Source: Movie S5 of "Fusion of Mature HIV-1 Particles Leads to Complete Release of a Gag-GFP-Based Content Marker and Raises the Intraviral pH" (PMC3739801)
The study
The authors track single fluorescent pseudoviruses (HIV-1 core, here carrying the ASLV-A Env protein) in live cells to test how a releasable content marker and a pH-sensing marker report opening of a pore in the viral membrane.

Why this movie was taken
It is a single-particle example from the synchronised-fusion experiments. Viruses entered CV-1 cells (monkey kidney) expressing the TVA950 receptor during 40 min at 37°C in 70 mM NH4Cl, which keeps endosomes neutral and blocks fusion. Local perfusion with HBSS removes NH4Cl and acidifies endosomes and virus interior; NH4Cl is returned after about 2-3 min. Green: YFP-Vpr in the viral core, dimmer at acidic pH. Red: Gag-iCherry, content marker, largely pH-insensitive; iCherry cut free from Gag can leave through a pore. Overlap looks yellow. The on-screen label names the solution, the clock is in seconds, and the white circle marks the particle to follow. Scale bar 4 µm. Frame interval not stated for this movie.

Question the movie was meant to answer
How do the green and red signals of a single virus behave when NH4Cl is removed and returned, and do they change together or independently?

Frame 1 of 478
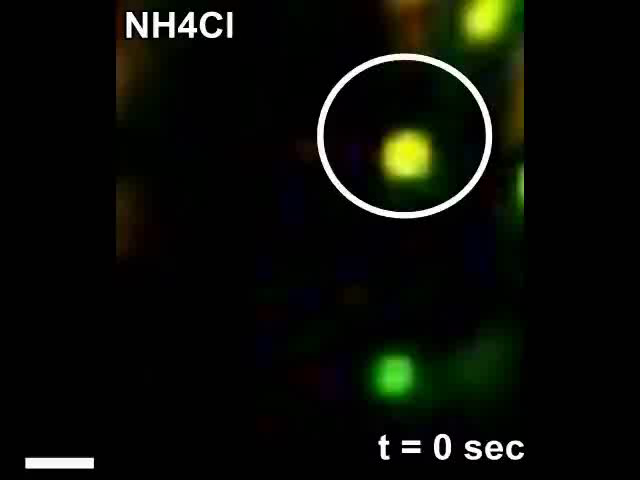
The circled virus is primed but held before fusion, probably inside an endosome of the CV-1 cell. Its ASLV-A Env binds TVA950, and other work shows that this receptor binding readies Env to refold at low pH, inserting its fusion peptide and merging the viral and endosomal membranes. Normally the V-ATPase supplies that acid; here ammonia from NH4Cl soaks up the protons, so many viruses can be taken up and wait at the same step.

Removing NH4Cl should let the endosome acidify, and protons that cross the viral membrane should dim YFP-Vpr in the core. A pore to the cytosol would let the interior re-neutralise, restoring YFP, and let free iCherry escape. Returning NH4Cl should also restore YFP without any pore, so only iCherry separates the two explanations.

At 0 s in NH4Cl, YFP-Vpr and iCherry overlap brightly in one compact spot, consistent with a near-neutral interior and retained content. The spot is blurred far beyond a virion's roughly 0.1 µm, so it cannot show whether the endosome holds one virus or several. A neighbouring particle shows YFP with little iCherry; it may have packaged little or lost it earlier, for instance through a damaged membrane.

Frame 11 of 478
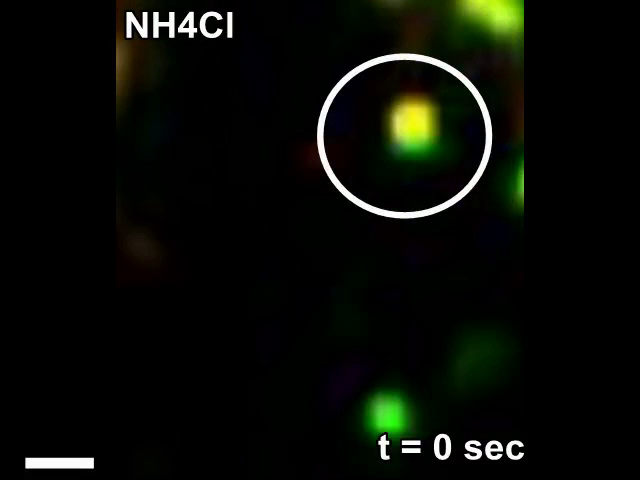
The circled virus is still held before fusion in NH4Cl, but the compartment carrying it is moving. It shifts slightly one way, then travels about 2 µm in the opposite direction. The particle with little iCherry makes its own roughly 2 µm move at a different moment and in another direction, so drift of the whole cell or stage cannot explain both. Motors probably pull these endosomes along microtubules, with kinesin and dynein accounting for reversals, though neither the tracks nor the motors are labelled. The clock still reads 0 s, so I cannot give a speed.

Raising endosomal pH has therefore not stopped transport. Both YFP-Vpr and iCherry remain bright, giving no sign of acidification or content loss. After the longer move, YFP-Vpr shows as a fringe on the side the virus came from; this probably reflects the two markers being imaged one after the other during motion, not iCherry separating from the core.

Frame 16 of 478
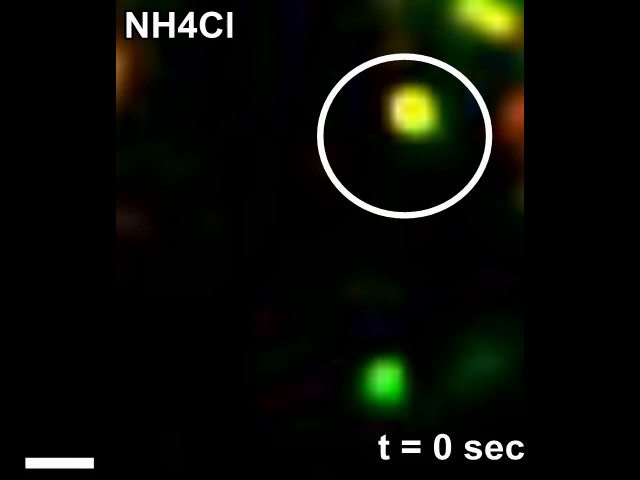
The circled virus is still waiting before fusion in NH4Cl, with its core marker and content marker together. Its YFP-Vpr fringe has almost gone and the two signals overlap again, both still bright. This supports my earlier reading that the fringe came from motion between exposures, because iCherry lost through a pore would not return to the core. The interior therefore still looks near-neutral and intact.

The compartment carrying the virus has slowed, probably because its motors are pausing or pulling against each other: it advances well under 1 µm in the same direction as its last run. The low-iCherry particle travels about 2 µm roughly the same way, while the bright particle beyond the circle shifts slightly the opposite way, so stage drift alone does not explain the movements. An iCherry-rich spot also appears beside the circle; it could be another moving virus caught between exposures, or one with little YFP-Vpr signal. The clock still reads 0 s.

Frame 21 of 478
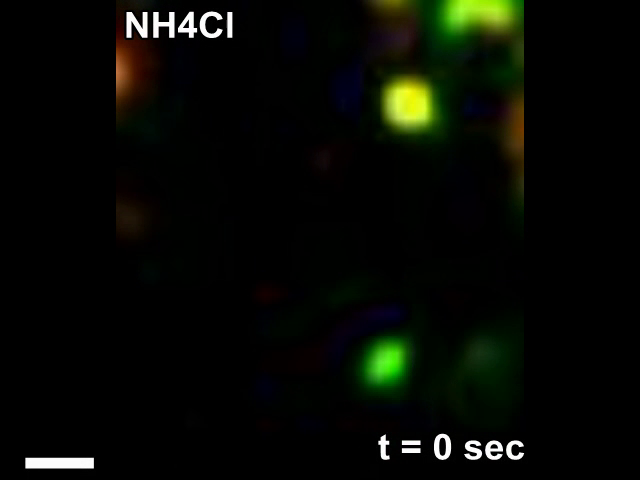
The circled virus is still primed but blocked from fusing. With NH4Cl present and the endosome probably still near neutral, Env has no acid trigger. YFP-Vpr and iCherry stay bright and overlapping in one compact spot now that the marking circle is gone, so there is still no sign of an acidified interior or a pore that lets content out.

The carrier advances only about 0.6 µm, while the low-iCherry particle moves roughly 1.2 µm in nearly the same direction. Part of this may be shared drift of the cell or stage, but the unequal distances suggest each endosome is also moving on its own, probably by motor transport.

The iCherry-rich spot beside the virus is dimmer and now shows some YFP-Vpr. That weakens my idea that it lacked core marker and favours a moving or out-of-focus virus. The bright neighbour beyond it now shows a YFP-rich end, probably motion between exposures or two viruses close together.

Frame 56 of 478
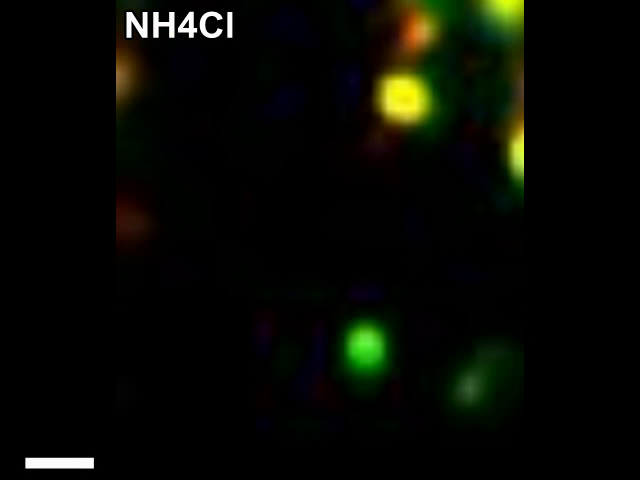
The virus is still held before fusion, and its endosome keeps shuttling while NH4Cl blocks acidification. The carrier runs roughly 1.2 µm, pauses, then comes back about half that distance. During this return the low-iCherry particle, which had mostly jittered in place, makes a run of nearly 2 µm the other way. Such opposed, stop-and-go movement again favours independent motor transport over stage drift.

YFP-Vpr and iCherry stay bright and overlapping throughout, and small shifts in their balance reverse rather than build up. The virus therefore still looks neutral inside and closed. This steady baseline also argues against spontaneous pore opening or strong bleaching so far, although YFP-Vpr is displayed at its brightest, so slight dimming would not show.

The iCherry-rich spot noted earlier stays near the field edge and again looks iCherry-rich in several images, so I was too quick to favour motion: it probably carries little YFP-Vpr. A second iCherry-rich spot, about 7 µm from that one, now sits next to the virus on the side of the crowd; it is a different particle. A bright double-labelled particle also enters at the edge. The clock is no longer displayed, so speeds remain unknown.

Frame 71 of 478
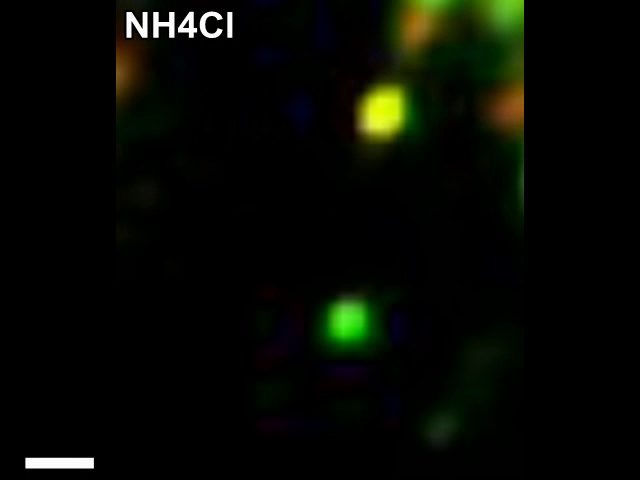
The virus is still held before fusion: in NH4Cl its Env probably has no acid trigger, while its carrier goes on moving in bursts. The carrier barely shifts for most of the interval, then jumps about 1.4 µm at the end. The low-iCherry particle covers nearly 2 µm in smaller steps, and a faint YFP-Vpr particle travels about 3 µm the opposite way, as expected if motors pull each endosome separately.

YFP-Vpr stays bright, so there is no sign of acid reaching the core. iCherry remains with it. A faint iCherry fringe appears just before the jump, on the side toward which the virus then moves, which again fits motion between exposures. The balance ends slightly toward YFP, but a single shift this small is within earlier fluctuations and is not evidence of content release.

The adjacent iCherry-rich spot stays behind when the virus moves off, so it is a separate particle, not iCherry shed by this virus. The double-labelled particle at the edge has largely left view.

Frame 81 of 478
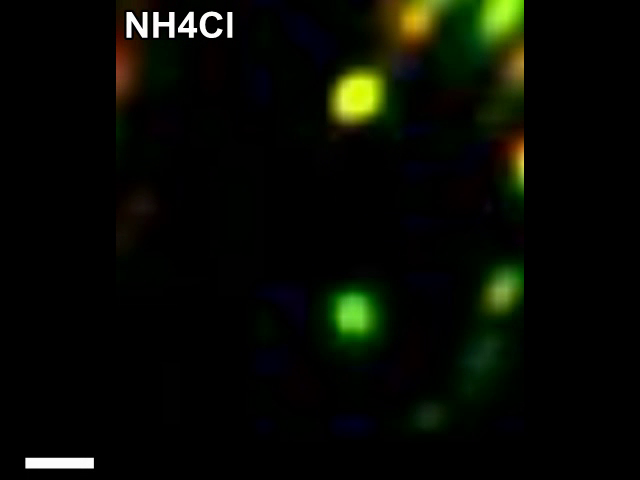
The virus remains held before fusion in NH4Cl, with its Env probably still lacking an acid trigger, while its carrier makes another short run. The first step, about 0.5 µm, is shared in size and direction by the low-iCherry particle and the faint particle beyond it, so it is probably drift of the cell or stage. The carriers then part: the virus travels roughly 1.4 µm one way while the low-iCherry particle moves nearly 1 µm on a diverging course, which drift cannot explain and motor transport probably does.

The slight lean toward YFP in my last note reverses midway, when iCherry gains, and then returns. Such back-and-forth is measurement fluctuation, not acidification or content loss; the virus looks neutral inside and closed.

A double-labelled particle moves in from the edge, and another appears nearer the virus, so viruses with both markers are still present elsewhere under the block.

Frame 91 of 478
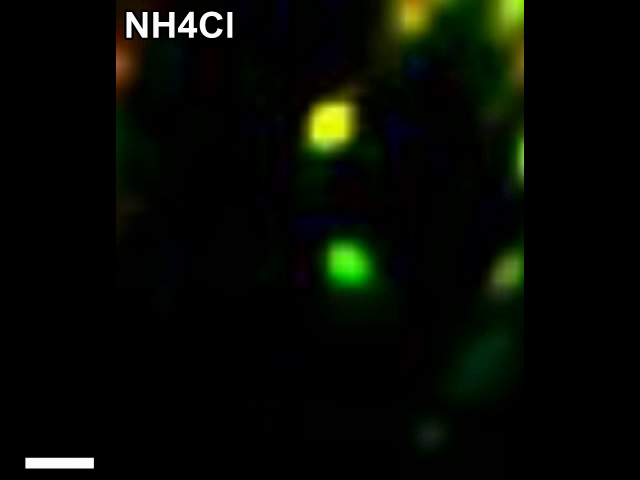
The virus is still waiting before fusion in NH4Cl, Env probably without its acid trigger, while its carrier makes a sustained run of about 2.3 µm in two similar steps. The low-iCherry particle stays nearly still during the first step, then jumps almost 3 µm the opposite way, so the two close from roughly 12.5 to 8 µm apart. A faint particle beyond them moves about 1 µm away from both. No shared drift gives such opposed paths; separate motors on separate endosomes probably do.

Midway, iCherry leads and YFP-Vpr trails along the direction of travel, then both overlap again in one bright spot. Released iCherry would not return, so this again fits motion between exposures. The virus still looks neutral inside and closed.

The low-iCherry particle ends with even less iCherry relative to YFP-Vpr, but one reading just after a fast run is too little to call content loss.

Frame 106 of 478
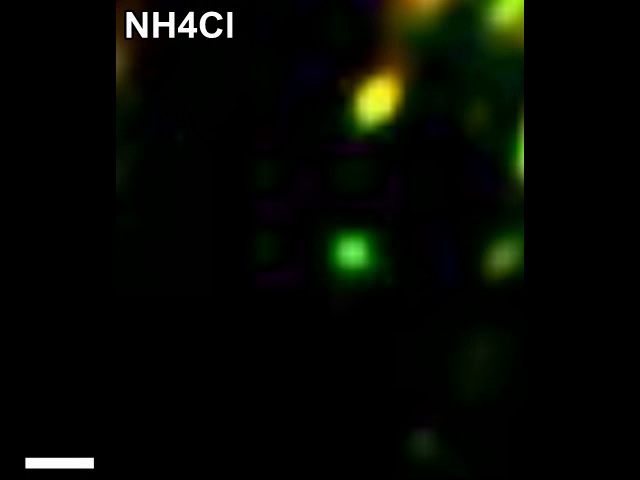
The virus is still waiting before fusion in NH4Cl, and its carrier now reverses, as expected when opposing motors take turns on one endosome. It first continues its last run by about 1 µm, then turns back by slightly more, and finally runs about 3 µm toward the crowded particles nearby. The low-iCherry particle shifts only about 0.7 µm overall, so this run is not drift. Each recorded image is held for about five movie frames, so stillness between steps does not by itself show a motor pause.

During the last step away from the crowd iCherry sits ahead and YFP-Vpr behind; after the final run a weaker iCherry fringe sits on the opposite, again leading, side. A fringe that flips with direction, with full overlap in between, strongly supports motion between exposures rather than iCherry escape. Both markers stay bright, so the virus still looks neutral and closed.

The low-iCherry particle shows no further iCherry loss, which weakens content release as the reason for its last dip. A streak of both markers between the virus and the crowd is probably another carrier, which could soon confuse the virus's signal.

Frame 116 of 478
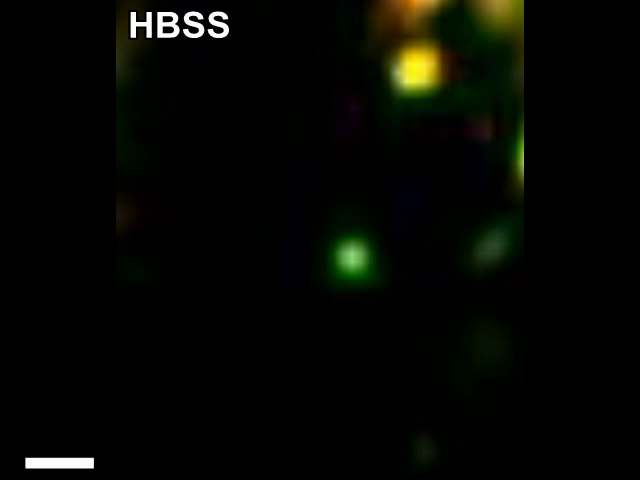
The block has just been lifted: HBSS replaces NH4Cl, so ammonia should diffuse out of the endosome, leaving its protons behind, while the V-ATPase pumps in more. Acidification could therefore start within seconds, with protons then crossing the viral membrane to reach the core.

The first new image in HBSS is consistent with that. The virus's balance tips from YFP-Vpr toward iCherry, and the crowded particles and the low-iCherry particle also lose YFP-Vpr relative to iCherry; the faint particle beside it dims in both markers, so it does not yet help. A shared shift is more suggestive than the earlier one-particle fluctuations, but it is a single image and a small change, so a change in focus or detection is not excluded. iCherry stays bright in the virus, so there is no sign of a pore.

Transport continues: the carrier advances about 0.8 µm, then 2 µm, toward the crowded particles, while the low-iCherry particle barely moves. An iCherry fringe again appears on the leading side before the longer step, then mostly disappears, as expected from motion between exposures.

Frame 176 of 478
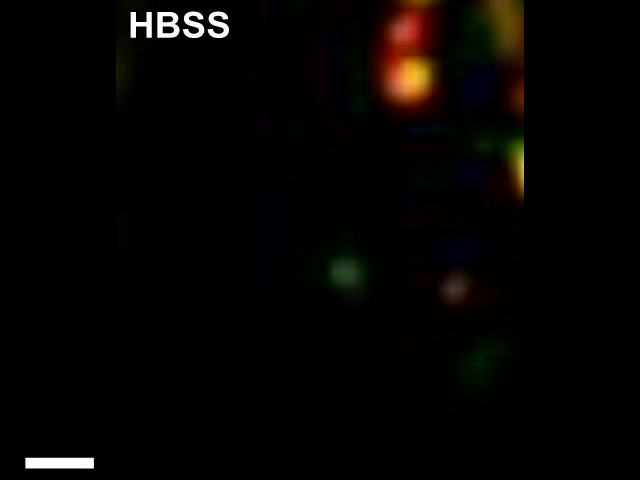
The virus is now probably acidifying inside: the V-ATPase refills its endosome with protons, which cross the viral membrane and dim YFP-Vpr in the core. YFP-Vpr falls stepwise relative to iCherry, most clearly in the second half of the interval, while iCherry stays bright. Neighbours in the crowd and the faint particle shift the same way. The low-iCherry particle loses about 70% of its YFP-Vpr, but its scant iCherry signal falls too, so it is weaker evidence. The persistent shared change supports acidification over the one-image focus artefact I left open. Bleaching fits less well, as YFP was steady in NH4Cl. A particle at the edge stays YFP-rich, so perhaps not every compartment acidifies equally.

The acid should now be triggering Env, but there is no sign of a pore: YFP-Vpr has not rebounded and iCherry has not dropped. The late iCherry fringe coincides with an iCherry-rich neighbour drawing close, so overlap, not release, is likelier. The virus's carrier has almost stopped, moving only about 0.6 µm net, while the faint particle travels about 3 µm.

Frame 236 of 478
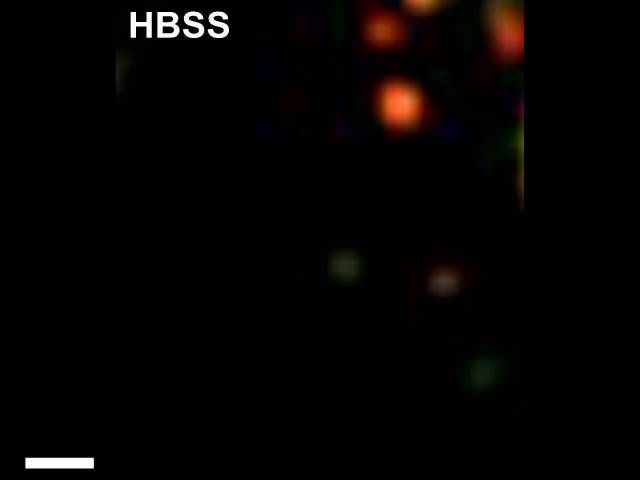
The virus interior now looks acidified but still closed. YFP-Vpr drops early in the interval and then stays low relative to iCherry, as expected if V-ATPase pumping has come to balance proton leak and proton entry into the virus has levelled off. A partial return toward YFP midway reverses by the end, so it is fluctuation rather than re-neutralisation through a pore. iCherry stays bright. The crowded particles also lean further toward iCherry, while the low-iCherry particle wavers and dims gradually toward the end.

The carrier moves about 1.7 µm away from its iCherry-rich neighbour early on, then barely shifts. The neighbour stays behind and the late fringe soon disappears, supporting overlap or motion rather than release. Some of the early balance change may reflect this separation, but the low YFP-Vpr lasts well beyond it.

Acid may already have refolded Env, even reaching hemifusion, in which lipids mix without a pore; neither marker would reveal that. The edge particle has dimmed while partly out of view, so it no longer gives good evidence for a compartment that resists acidification.

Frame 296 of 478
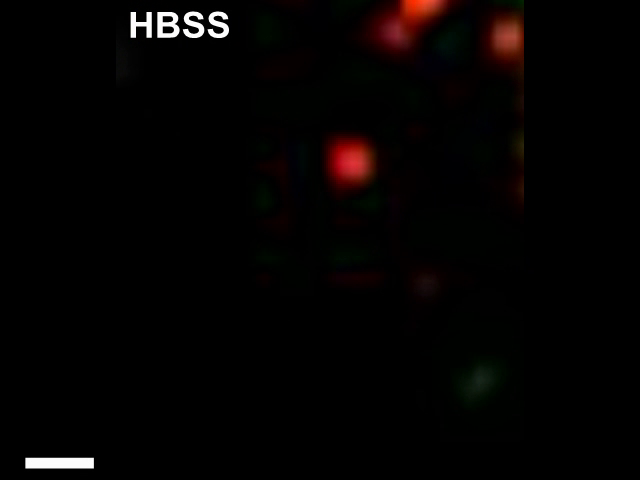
The virus interior is probably acidifying further. YFP-Vpr slips from the start, has more than halved by the middle of the interval, and after one brief upturn sinks to about a quarter, so iCherry dominates the particle. My note that proton entry had levelled off was therefore premature; the V-ATPase is probably still lowering endosomal pH. In related CV-1 experiments endosomal pH keeps falling through a 2 min HBSS pulse, to about 5.7 [PMC3349758].

iCherry stays compact and bright while YFP-Vpr fades, so the markers are changing independently. The content appears to be retained, and without a lasting YFP rebound there is no sign of a pore to the cytosol. Hemifusion remains possible but invisible.

The carrier runs about 4.4 µm away from the crowd, fastest late in the interval when YFP-Vpr is already low; this may reflect endosome maturation, but nothing here marks it. The YFP-rich particle nearest the virus fades almost from detection and its neighbour dims, as acidification predicts, though bleaching or loss of focus could contribute. The faintest distant YFP particle dims and recovers, so its fluctuations say little about pH.

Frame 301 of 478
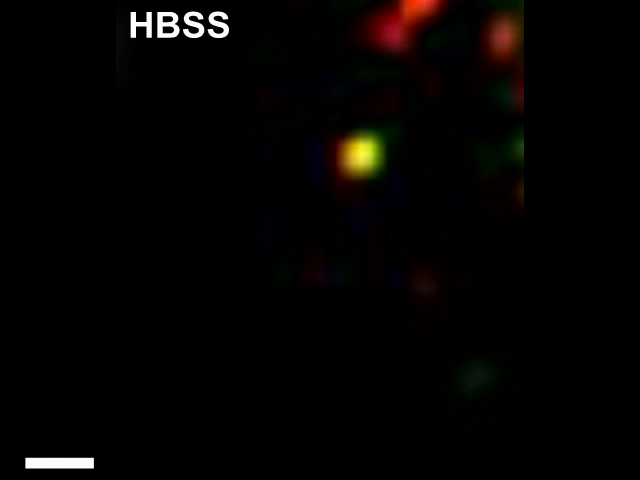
The virus has probably just opened a fusion pore: its YFP-Vpr, nearly lost to acid, rebounds within one recorded image to about the brightness of iCherry. HBSS is still running and the crowded particles stay iCherry-dominated, so returning NH4Cl or a general pH or focus change is an unlikely cause. More likely, low pH has made Env join the viral and endosomal membranes, and the near-neutral cytosol now takes up the core's protons. Leakage or rupture of this one endosome could also do this, and a single image needs confirming.

iCherry stays bright in the virus, so the two markers part ways: proton escape is visible but content release is not. The pore is probably still too narrow for free iCherry, a protein a few nanometres across, or release has had too little time. A slight iCherry fringe trails the virus's roughly 0.7 µm step; it is too small to count as release. At the edge, a partly cut-off particle also gains YFP-Vpr, but may simply be moving into view.

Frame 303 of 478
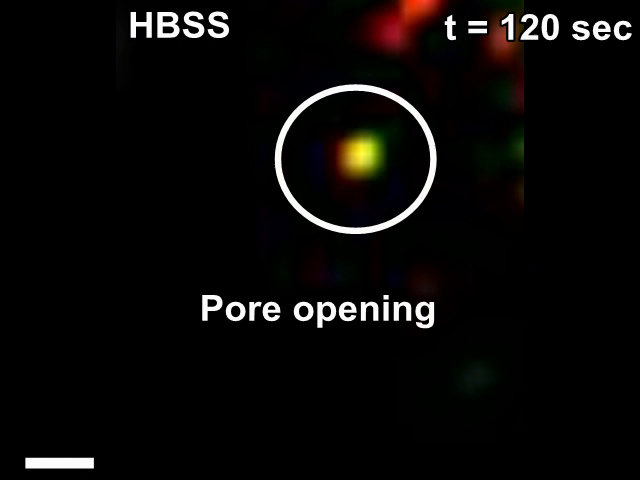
The virus shows no new change: this is the same recorded image, held still, with YFP-Vpr restored and iCherry retained in one compact spot. The authors now label it pore opening. Their reading matches mine, but the label is not a second measurement, so persistence of the YFP signal still has to be shown.

The clock, at 120 s, adds timing. If it counts from the first image and images are evenly spaced, each lasts about 2 s. Env then fused roughly 75 s after HBSS arrived, a delay that probably combines endosome acidification with Env refolding and membrane merger. The core re-neutralised within about 2 s, far faster than it had acidified. That fits protons escaping through a sudden opening into the buffered cytosol, though endosome rupture remains possible. Earlier jumps of 2–3 µm per image become about 1–1.5 µm/s, within the range known for microtubule motors.

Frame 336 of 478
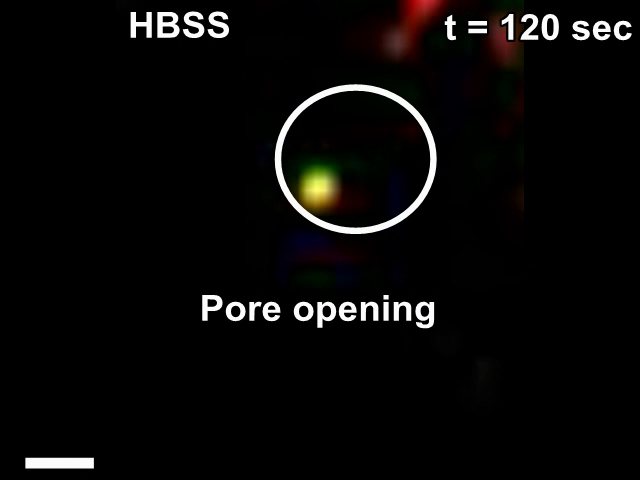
The virus's core stays neutral, as expected if the fusion pore remains connected to the buffered cytosol. YFP-Vpr holds its restored brightness through about six more images, roughly 12 s by my estimate, since the displayed clock stays at 120 s. That supplies the persistence I wanted. HBSS is still running and the crowded particles remain iCherry-dominated, so recovery is still confined to this virus. If the pore had closed for long, the V-ATPase would probably have re-acidified the interior; brief flickering could be missed. Endosome rupture is not excluded.

iCherry also stays bright and compact, so protons escape but bulk content does not. The pore probably remains too narrow for free iCherry. A slight lean toward YFP midway reverses and is not release.

The virus creeps about 3 µm away from the crowd in small steps, with YFP-Vpr occasionally trailing as in earlier motion. It is probably still attached to a transported endosome, as a small pore would allow. The faint distant particle nearly disappears, through acidification, bleaching or defocus.

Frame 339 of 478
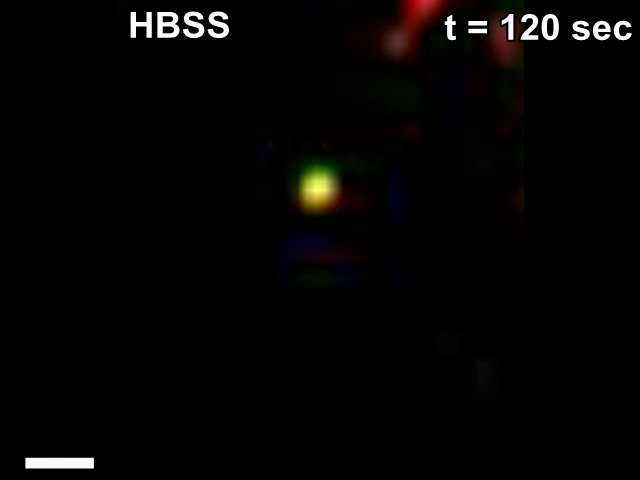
The virus shows no new step: its core still looks neutral and its content retained, as expected if a narrow fusion pore stays connected to the cytosol. YFP-Vpr and iCherry keep the same brightness and overlap, and neither the virus nor the iCherry-dominated crowd moves. This is probably the same recorded image held over, with only the authors' annotation removed, so it adds no independent evidence that the pore has stayed open.

HBSS is still running, so the YFP recovery continues to precede any return of NH4Cl. That order matters: once NH4Cl returns, acidic but unfused viruses should also regain YFP-Vpr, whereas this one, already neutral, should change little. Whether free iCherry eventually leaves will then be the remaining test of whether the pore widens.

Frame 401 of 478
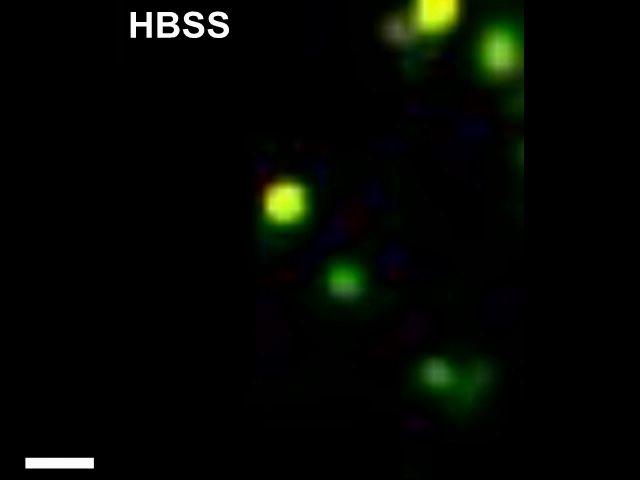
Cellular compartments are re-neutralising together, probably because NH4Cl has reached the cells, although the label still reads HBSS. Ammonia enters and binds protons in endosomes and cores without any pore. YFP-Vpr returns faintly in one recorded image and strongly in the next: crowded iCherry-dominated particles become bright in both markers, and YFP-rich particles near the virus and farther away reappear. Acid quenching, rather than the bleaching I had left open, therefore explains most of their earlier fading. The crowd's iCherry brightens too, so a change of focus may add to this, but focus alone would not swing the balance toward YFP.

The tracked virus had held its recovered signal alone for about eleven further images, roughly 22 s by my estimate, while moving about 2 µm. Its YFP-Vpr now rises by at least 40%, so I was wrong to expect little change. In related CV-1 experiments removing NH4Cl acidifies the cytosol too, to about pH 6.8, with near recovery before NH4Cl returns [PMC3349758]; ammonia may therefore be raising cytosolic pH, felt through the pore. Its core may instead not have been fully neutral, or a second, still acidic virus may share the spot. iCherry stays bright and compact, so the stronger YFP lean is not content release, and the pore may still be narrow.

